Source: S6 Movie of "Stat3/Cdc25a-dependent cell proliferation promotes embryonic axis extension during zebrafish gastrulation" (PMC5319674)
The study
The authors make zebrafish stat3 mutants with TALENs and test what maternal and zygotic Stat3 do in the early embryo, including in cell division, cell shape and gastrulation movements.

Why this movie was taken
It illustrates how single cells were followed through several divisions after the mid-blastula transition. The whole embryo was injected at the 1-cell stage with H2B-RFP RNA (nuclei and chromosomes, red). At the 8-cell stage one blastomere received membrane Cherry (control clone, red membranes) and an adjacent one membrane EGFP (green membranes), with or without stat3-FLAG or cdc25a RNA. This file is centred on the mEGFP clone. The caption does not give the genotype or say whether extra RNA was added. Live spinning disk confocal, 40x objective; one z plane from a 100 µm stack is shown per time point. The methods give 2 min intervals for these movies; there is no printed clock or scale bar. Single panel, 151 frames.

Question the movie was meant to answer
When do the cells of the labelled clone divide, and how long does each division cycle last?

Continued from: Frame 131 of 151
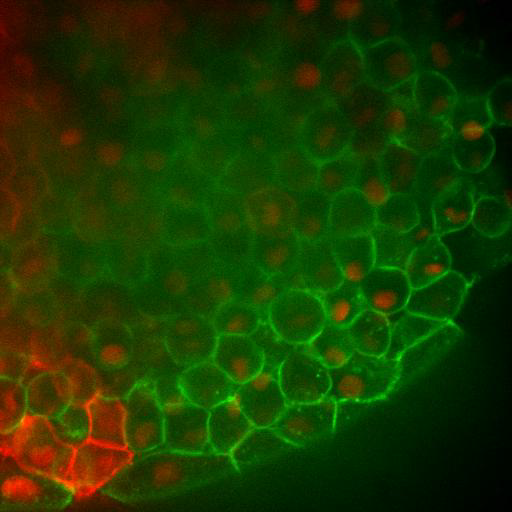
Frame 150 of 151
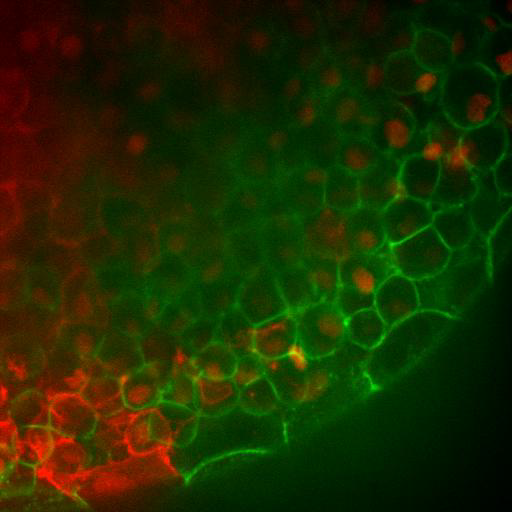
The deep cells of the two clones are now intermingling, while the flattened surface cells keep a continuous boundary. mCherry-outlined cells lie several cells inside mEGFP territory, but they became obvious only in the last 6 min or so, so they probably rose from another depth, or the plane shifted. The mEGFP cell left between mCherry cells by the earlier border division stayed there for at least another 26 min, changing from rounded to lens-shaped and then angular, so it is not just crossing the plane. In other zebrafish work, deep cells intercalate during epiboly under a cohesive enveloping layer. Here, an mCherry surface cell still meets its long, thin mEGFP neighbour end to end, although their junction has moved along the margin.

Mitoses remain few but quick. At the far side, one cell of the mEGFP clone showed ragged chromosomes, then a plate, then two separated sets, all within about 4 min. Near the border, ragged chromatin was followed within 6 min by a compact bright bar, probably chromosomes on a spindle, but separation was not resolved there. Most nuclei are round and uncondensed, consistent with long interphases, although mixing now makes single lineages harder to follow.

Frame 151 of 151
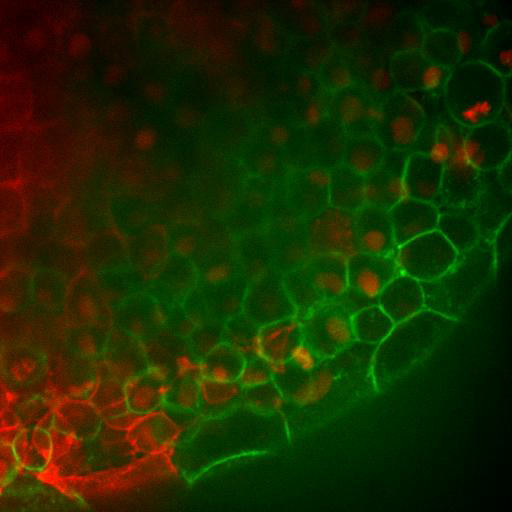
A large, round mEGFP cell at the far margin has now entered mitosis, so even at the end of the film an isolated cell can still condense its chromosomes abruptly. Within 2 min its mottled, notched nucleus contracted into a ragged, intense H2B bar, probably a prometaphase or early metaphase plate. The mottling was therefore probably prophase. The cell was already round, and no sister sets or furrow are visible, so its division goes unrecorded. Neighbouring nuclei stay diffuse, which fits independent Cdk1 activation.

Near the mCherry border, irregular chromatin now forms a rounded, patchy cluster, either chromosomes seen end-on or karyomeres after mitosis. Deep-cell outlines there changed within the same 2 min while surface junctions barely altered. Cell motility may contribute, but overlap and a small tissue shift could also do this.

Overall, the movie shows brief mitoses separated by longer and more variable interphases; with no stated genotype or added RNA, it cannot assign that timing to Stat3.

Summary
Early zebrafish blastomeres divide without growing, using maternal supplies, so each round leaves smaller cells. At about 2 min per frame, the mEGFP clone begins with a few large, already staggered cells. Its cycles then lengthen. In one central line, anaphases at frames 1, 12, 25 and 47 give cycles of about 22, 26 and 44 min. A lower-margin line divided at about frames 16, 36 and 78, giving 40–42 and then 82–84 min. A cell at the clone border took about 58 min. Early sisters divided within 2 min of each other; by 130 min, neighbours in contact could be out of step by tens of minutes. From about 170 min mitoses were scattered, and one began as late as 300 min.

Mitosis stayed brief throughout, with visible condensation to anaphase often taking under 10 min. The extra time therefore lay mainly in interphase, probably through longer S phase, added gap phases or delayed Cdk1 activation, as expected around the mid-blastula transition. mCherry control cells also slowed. Late on, deep cells of the two clones probably mixed beneath flattened surface cells, helped in one case by a division that set an mEGFP daughter between mCherry cells.

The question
The movie answers this for a few lines. Clone divisions are clear at frames 1, 11–12, 25, 30, 36, 40, 46–47, 59, 67, 73–75, about 78–80, 84, 115, 118 and 144, among others.

Measured from anaphase to anaphase, cycles lasted about 20–22 min (ending at 20–22 min of film), 26 min (ending at about 50 min), 40–44 min (ending at 70–92 min), 58 min (ending at about 118 min) and 82–84 min (ending at about 155 min). The second late margin cell took about 44 min from mitotic exit. After that only minimum interphases can be given, such as at least 34 min by frame 112. A single plane loses nuclei and daughters, so the central line could not be followed to a division after frame 47. Unknown genotype and RNA prevent conclusions about Stat3.

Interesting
1. Touching cells differed greatly in interphase length despite similarly fast mitoses. Two sisters born at frame 36 even parted company: the deep one divided again after 82–84 min, while the one that flattened along the surface showed no mitosis in that time. Depth or enveloping-layer fate, nucleus-to-cytoplasm ratio or unequal inheritance of Cdc25a could explain this. I am fairly sure of the spread, not its cause. Full-stack lineage tracking with cell volumes, plus a PCNA reporter for S phase, would test it.

2. Surface cells kept a continuous mEGFP–mCherry boundary while deep cells of the two clones appeared among each other (frames 104–151). Stronger surface junctions could hold that layer together while deep cells move, and divisions at the border (frames 113–116) can place daughters across it. I am moderately confident of mixing, because focal shift could contribute. Three-dimensional tracking, then mosaic disruption of E-cadherin, would test it.

3. Several margin and surface mEGFP cells contained bright membrane-marker puncta, clearest at frames 67 and 85. These may be endosomes, perhaps reflecting membrane turnover as cells flatten, but better illumination near the surface or marker aggregation could explain them. Confidence is low. Rab5 or Rab11 co-labelling and dye uptake would distinguish these.

